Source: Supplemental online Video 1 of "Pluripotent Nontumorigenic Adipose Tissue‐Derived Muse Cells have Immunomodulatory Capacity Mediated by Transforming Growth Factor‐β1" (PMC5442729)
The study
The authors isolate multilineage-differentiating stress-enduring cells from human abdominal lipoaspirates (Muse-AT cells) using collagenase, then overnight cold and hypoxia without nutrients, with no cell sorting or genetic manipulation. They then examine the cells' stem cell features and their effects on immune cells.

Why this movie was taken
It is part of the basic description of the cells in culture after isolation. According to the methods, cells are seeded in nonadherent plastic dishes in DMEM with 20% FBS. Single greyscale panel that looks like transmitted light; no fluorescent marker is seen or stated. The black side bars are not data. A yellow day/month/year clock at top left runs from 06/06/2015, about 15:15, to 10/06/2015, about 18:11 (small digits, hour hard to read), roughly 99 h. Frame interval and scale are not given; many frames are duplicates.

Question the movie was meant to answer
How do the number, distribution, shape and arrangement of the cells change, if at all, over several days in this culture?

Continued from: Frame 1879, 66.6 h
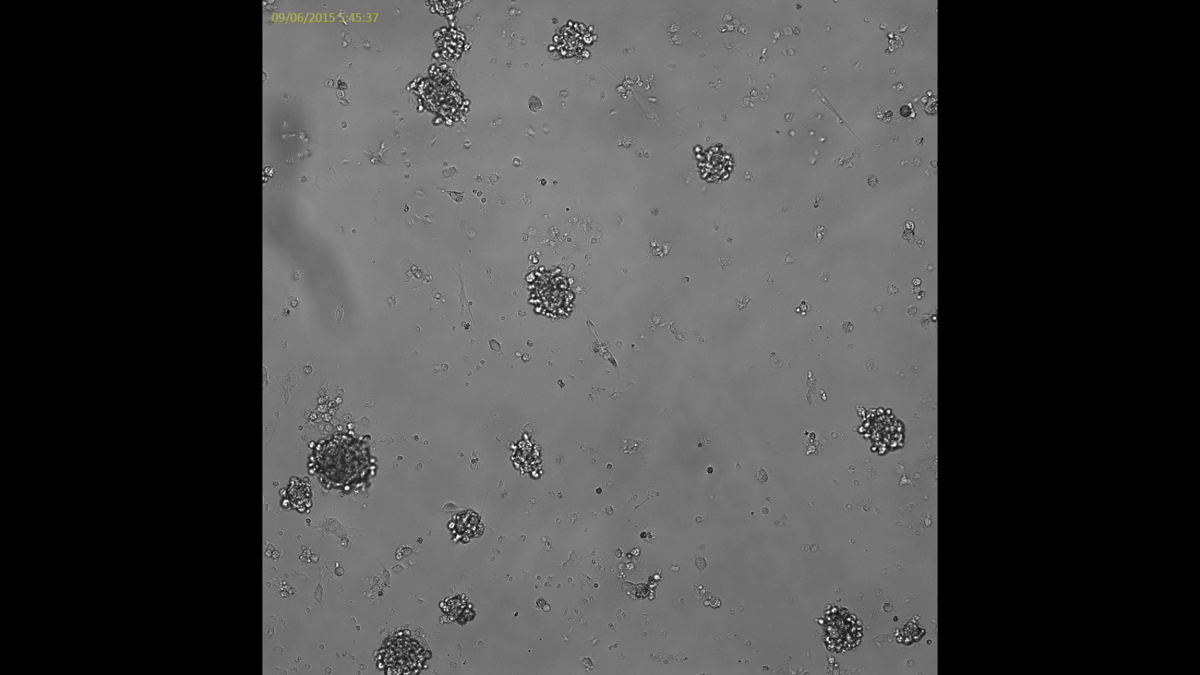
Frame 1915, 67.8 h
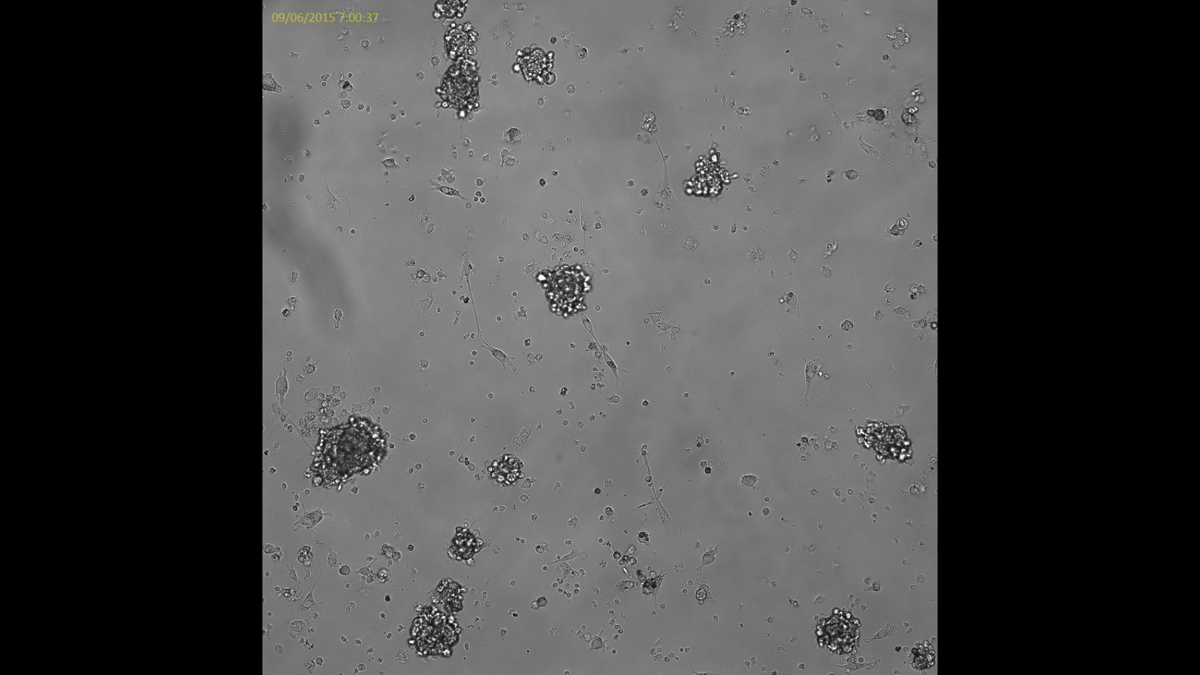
The cells complete another rapid fusion. The largest aggregate and the small cluster beside it close their gap, touch by about 63 h on the clock and form one dense oval mass by 63.5 h, far sooner after contact than the central pair. A small cluster probably spreads into a larger one quickly because fewer cells must rearrange, helped by adhesion and contraction. The pale group next to them stays in place, still looking anchored.

Lower on the same side, two clusters meet by 63.2 h but remain two-lobed. At the opposite end, the chained clusters press closer without rounding. Another aggregate instead loosens from round to ragged by 63 h, near a long, stretched cell that may be tugging on it.

The flattened cell I called almost separate is covered by its cluster again by 63.2 h, so it did not leave. A neighbouring stromal cell contracts to an oval, then sends out processes by 63.8 h. More spindle cells are distinct, partly through focus. Division remains unidentifiable.

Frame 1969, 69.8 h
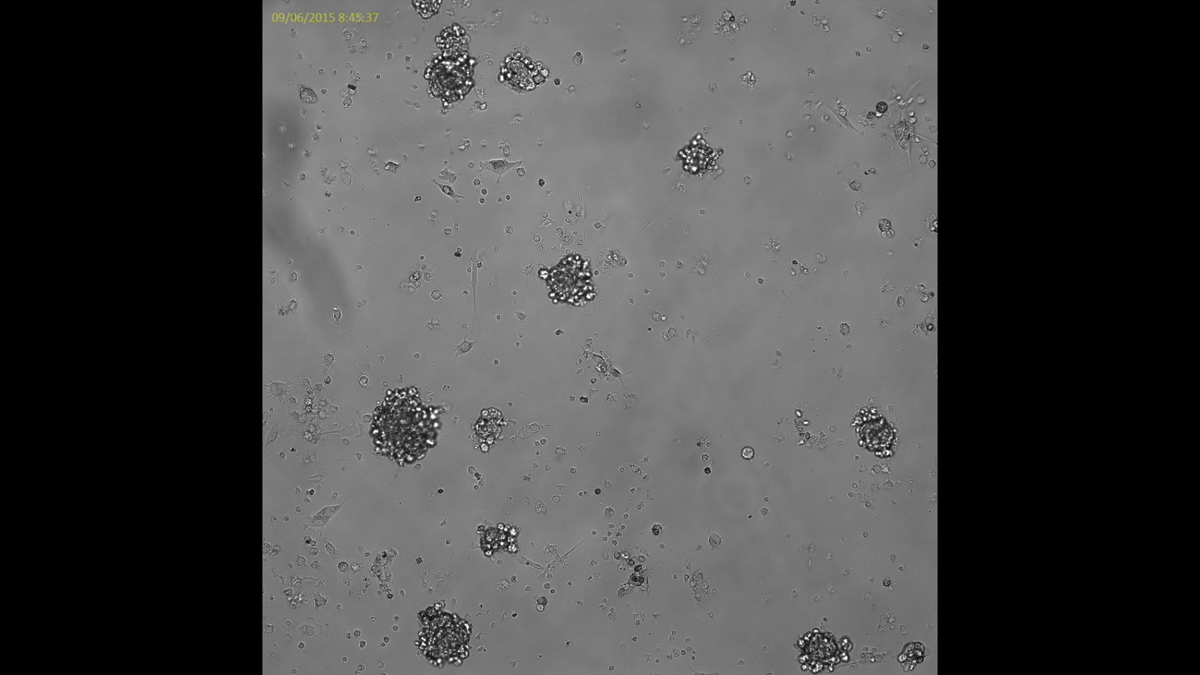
The cells complete another fusion and again break loose contacts. The two-lobed mass low in the field closes its cleft by about 64.5 h on the clock and stays compact to 65.5 h. The largest aggregate rounds from an oval over about 1.5 h while leaving the pale, anchored group. A thin, straight process spans the widening gap at 65-65.2 h and by 65.5 h stops short of the aggregate in a fanned end. It is probably a stromal cell stretched until its hold failed, so attachment resists movement as well as driving it.

The ragged cluster I thought was being tugged elongates at 64.5 h, then tightens by 65 h, and the stretched cell beside it is no longer seen, consistent with released tension. The central aggregate also loses contact with its spindle cell. Two small clusters instead loosen, one becoming paler and irregular, so compaction is still reversible.

A solitary, flattened cell rounds up by 65 h. This could be preparation for division or simple detachment, since cells losing their grip in interphase round up much as mitotic cells do [PMC10165398]; no cleavage is visible yet.

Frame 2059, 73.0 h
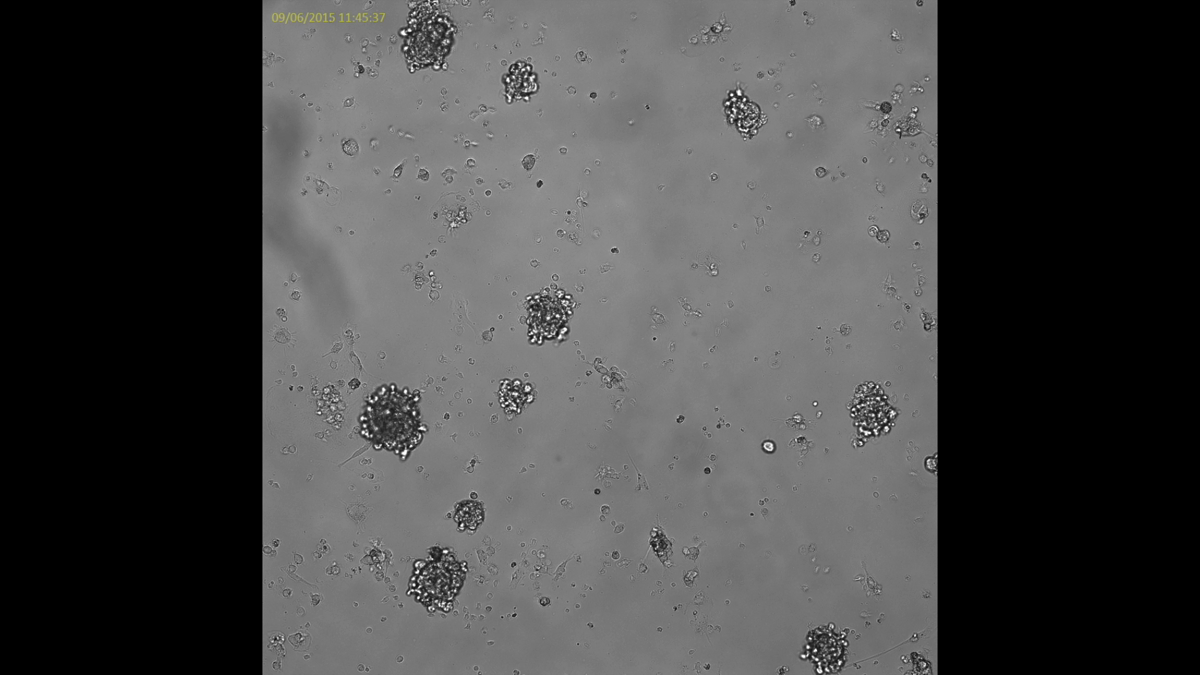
The cells complete a fusion in the uppermost aggregate, while most other clusters reshape without merging. Its small upper lobe is largely absorbed by 66.5 h on the clock. A neighbour meets it from the field edge at about 67-67.5 h and is broadly joined by 68.5 h, though not yet rounded.

The small cluster low in the field passes through elongated and loose forms before tightening into a compact ball by 68.5 h. This occurs without fusion, so adhesion and contraction within the cluster probably suffice. The pale, anchored group beside the largest aggregate gathers into a loose, grape-like group, still separate. Elsewhere, a cluster stretches into an oval.

Stromal cells also change grip: one spindle cell shortens by 68.5 h, while a long, straight process joins the bottom corner pair without narrowing their gap, so a link alone does not ensure pulling.

The solitary cell that rounded up at 65 h, which I can follow from image to image, stays round and single for over 3 h. That is long for a mitosis (about 30 min in cultured retinal epithelial cells [PMC4946878]), so it is either delayed in division or simply detached. No cleavage is visible.

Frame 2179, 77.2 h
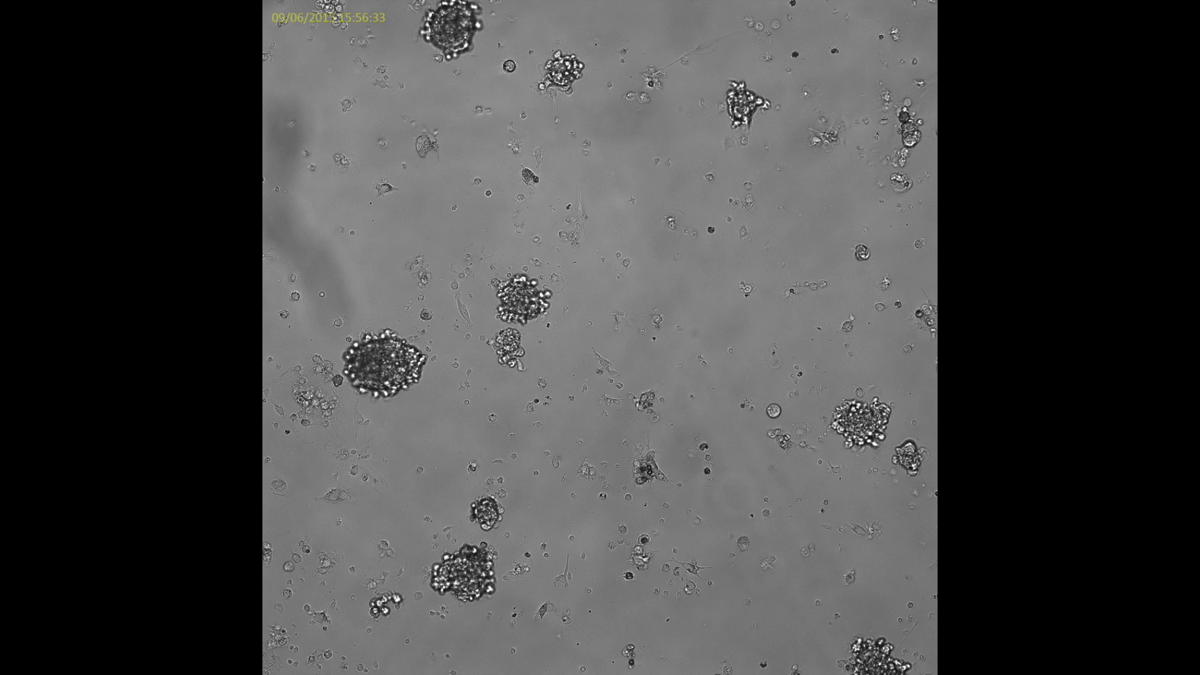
The cells complete two more fusions, while other close neighbours stay separate. The uppermost aggregate absorbs the neighbour it met earlier and is nearly round by about 70.4 h on the clock. The bottom corner pair closes from about 69.9 h, touches by 71.2 h and looks like one mass by 71.9 h. My earlier remark that their linking process did not narrow the gap was therefore premature; pulling is possible, though the link is not clear throughout.

The small central cluster travels steadily toward the larger aggregate and is at or near contact by 72.4 h, without merging. Low in the field, a small compact cluster stays beside a larger one throughout, so proximity alone is still not enough. The largest aggregate brushes the pale, anchored group at 69.9 h, leaves it behind and becomes oval without a visible merger, probably by internal rearrangement.

Attachment also remains reversible: a spread group low in the field rounds into a few loose, bright cells, while an upper-field cluster goes from round to angular, as if pulled at its corners. The solitary round cell is still single more than 7 h after rounding up, and I see no division.

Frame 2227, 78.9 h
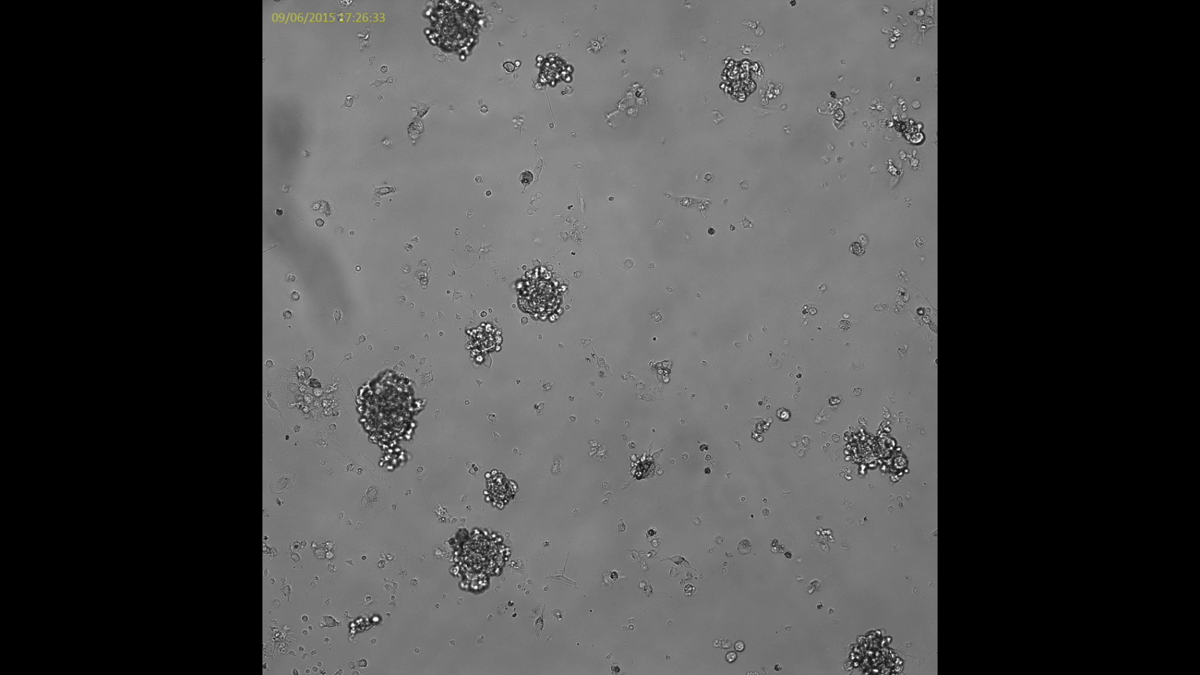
One cell now almost certainly divides. The solitary cell that rounded up at 65 h is still a single sphere at 72.9 h on the clock; in the next image, 15 min later, two equal round cells sit touching in its place. Each has about 0.8 of its diameter, as expected if one volume is shared by two, and no neighbour of that size was close enough to have arrived. The daughters then swing until one overlaps the other and stay together. Some eight hours of rounding is far beyond ordinary mitosis, so the cell was either held in mitosis or detached first and divided later.

Among the aggregates, one fusion holds and another contact fails. Near one side, a large aggregate and its smaller companion close their gap by about 73.9 h and are two-lobed by 74.2 h. The small central cluster meets the larger aggregate at 73.2-73.4 h but retreats by 73.7 h, probably carried away before enough adhesions formed.

The largest aggregate swings upright and protrudes a lobe by 73.7 h. No incoming cluster is visible, so its own cells were probably squeezed or pulled out, or turned into view. The angular upper-field cluster rounds up, consistent with released tension.

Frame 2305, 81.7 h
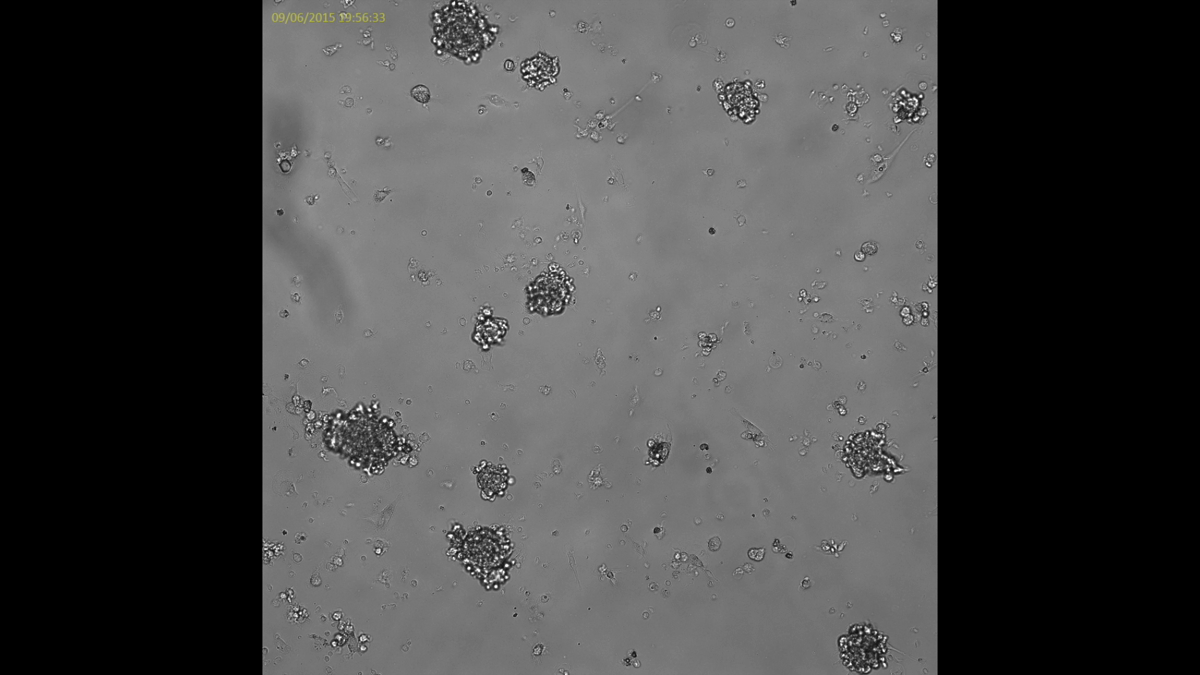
The cells press on with one fusion while rearranging others. The two-lobed mass near one side loses its cleft over about 74.9-75.9 h on the clock and is mostly one body by 76.7 h, though a tapered corner suggests incomplete rounding or a local pull.

The largest aggregate does not shed its lobe intact. The lobe thins into a tail by 74.9 h, then shortens, leaving a few pale, loose cells against an oval body. Most of its cells were probably drawn back in, while some slipped free or stayed gripping the dish. The aggregate also reaches the anchored group at about 74.7 h and remains close as that group narrows toward it, without merging. Elsewhere, a short chain of bright cells disperses by 75.4 h, and the central pair still stays apart.

Attachment keeps changing: a spread stromal cell rounds up by 75.4 h and stays round to 76.7 h without cleavage, while another extends a long process beside a small cluster. The new daughter cells hold less grip: what is probably the same pair jumps about four cell widths by 75 h, and stays round and touching to 76.7 h. Other round-cell doublets persist; without a parent in view, adhesion explains them as well as division.

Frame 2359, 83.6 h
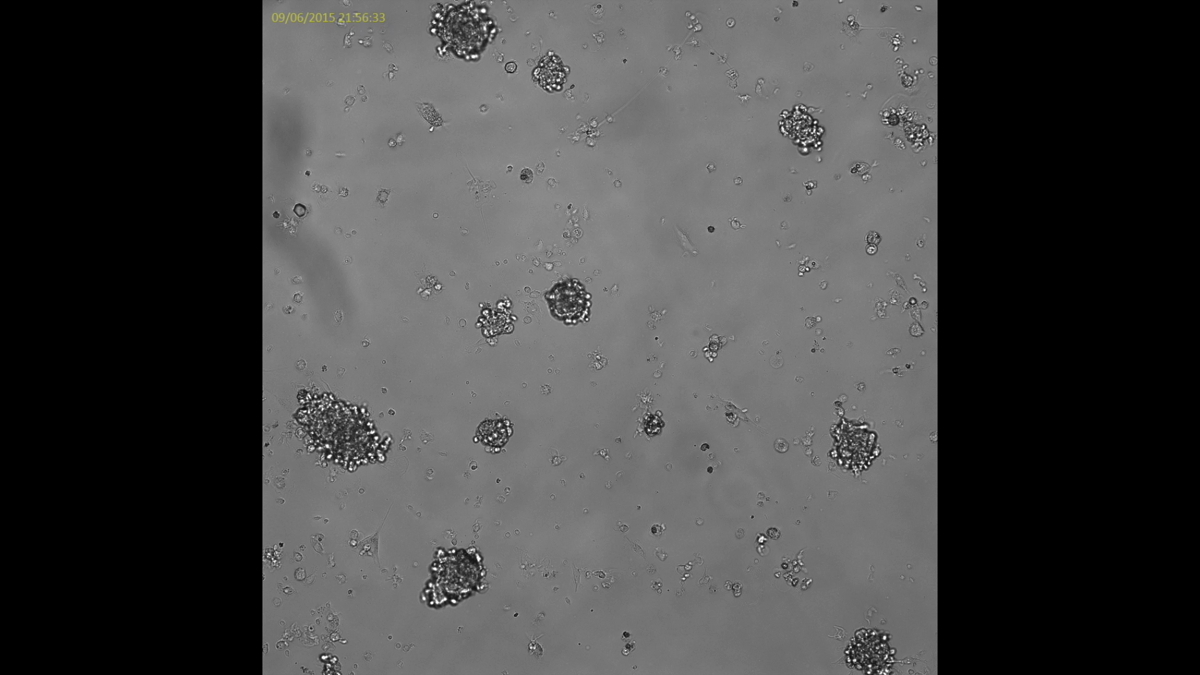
The cells finally secure a union that earlier contacts failed to hold. The largest aggregate lengthens toward the anchored group, covers its position by about 77.9 h on the clock and forms one elongated mass by 78.4 h, while its opposite tail shortens. Stromal cells holding that group probably pulled the aggregate over them as the tail's grip released, but overlap without full fusion is possible.

Cohesion fails elsewhere. The compact uppermost side cluster loosens by about 77.9 h and is split into pale, ragged groups by 78.4 h; nearby, a long spindle cell shortens from 77.7 h, so changing traction may have contributed. The central pair nearly meets at 77.7 h but parts, though its larger member rounds. A small compact cluster moves away from the large aggregate below it.

The spread cell that rounded by 75.4 h is probably the one that turns angular from 76.9 h and flattened by 78.4 h, still single. This favours a change in attachment over division.

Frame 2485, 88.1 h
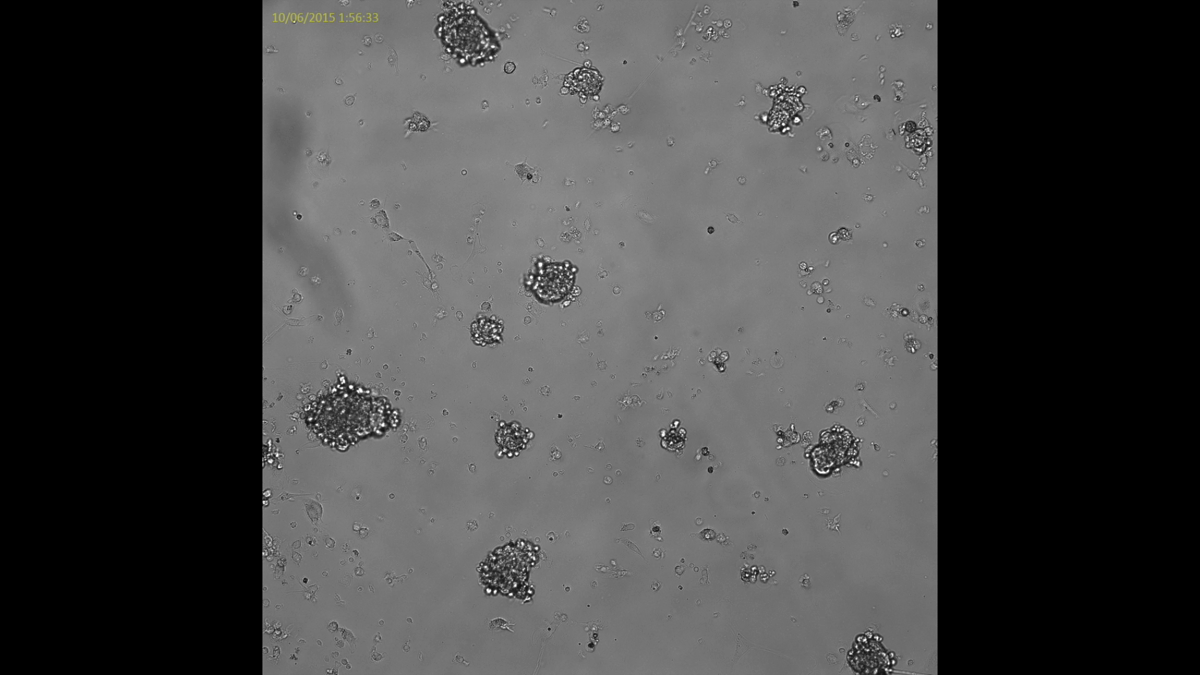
The cells secure the union reported at 78.4 h. The largest aggregate turns as a unit, leaves no separate anchored group behind, and draws its lobed ends into a compact oval by 82.7 h on the clock with a paler cap. This favours true fusion over simple overlap. At 80.7 h its lobe still carries stretched cells with short processes, which retract by 81.4 h, so stromal cells probably reach for the dish and release while contraction pulls them in.

The ragged side cluster that I described as splitting regathers around its dark round cell by about 79.9 h, so that loss of cohesion was partly reversible. The central pair nearly touches at 81.9 h and parts again.

A few isolated round cells barely move while nearby clusters travel, which argues against flow and favours active traction, unless those singles are stuck down. A chain of stretched, spindle-shaped stromal cells also appears by 82.7 h, while a spindle cell elsewhere is no longer visible from 80.7 h. I see no further division.

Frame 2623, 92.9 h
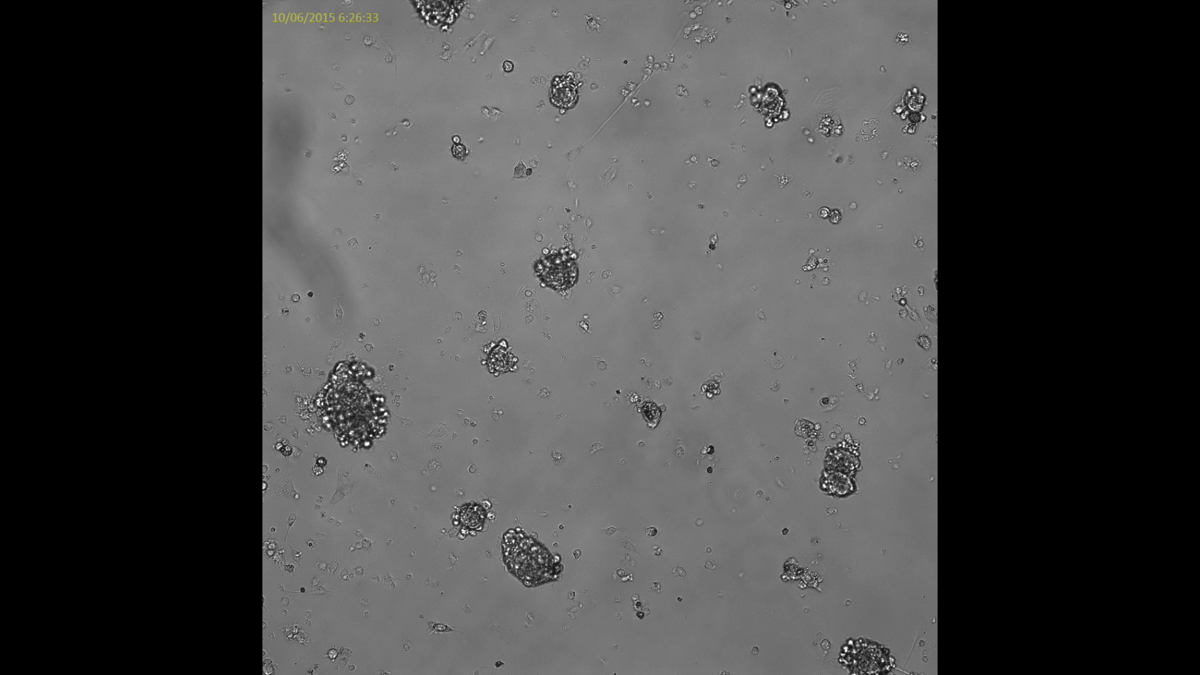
The cells keep their largest fusion intact while it deforms. I overstated that aggregate's compaction at 82.7 h: its paler cap pushes out again by 83.4 h on the clock, shortens, then swings round as the body turns upright by about 84.9 h. Staying joined through this strengthens the case for true fusion, although a curved lobe persists at 87.2 h. Uneven traction from attached cells probably drives the turn.

The lower aggregate closes its notch by about 84.9 h, then tapers into an oval with a smoother edge, suggesting tighter surface adhesion and tension. A smaller cluster travels toward it, fastest before 84.9 h, but stays separate. The aggregate on the opposite side instead develops a waist and is two-lobed by 87.2 h without a visible incoming cluster, so internal contraction or opposing pulls may be reshaping it.

Attachment stays dynamic: the spindle-cell chain shortens by 83.4 h and disappears, while a small cluster flattens, then rounds. Another stromal process becomes long and straight beside the upper cluster without drawing it in. I see no further division.

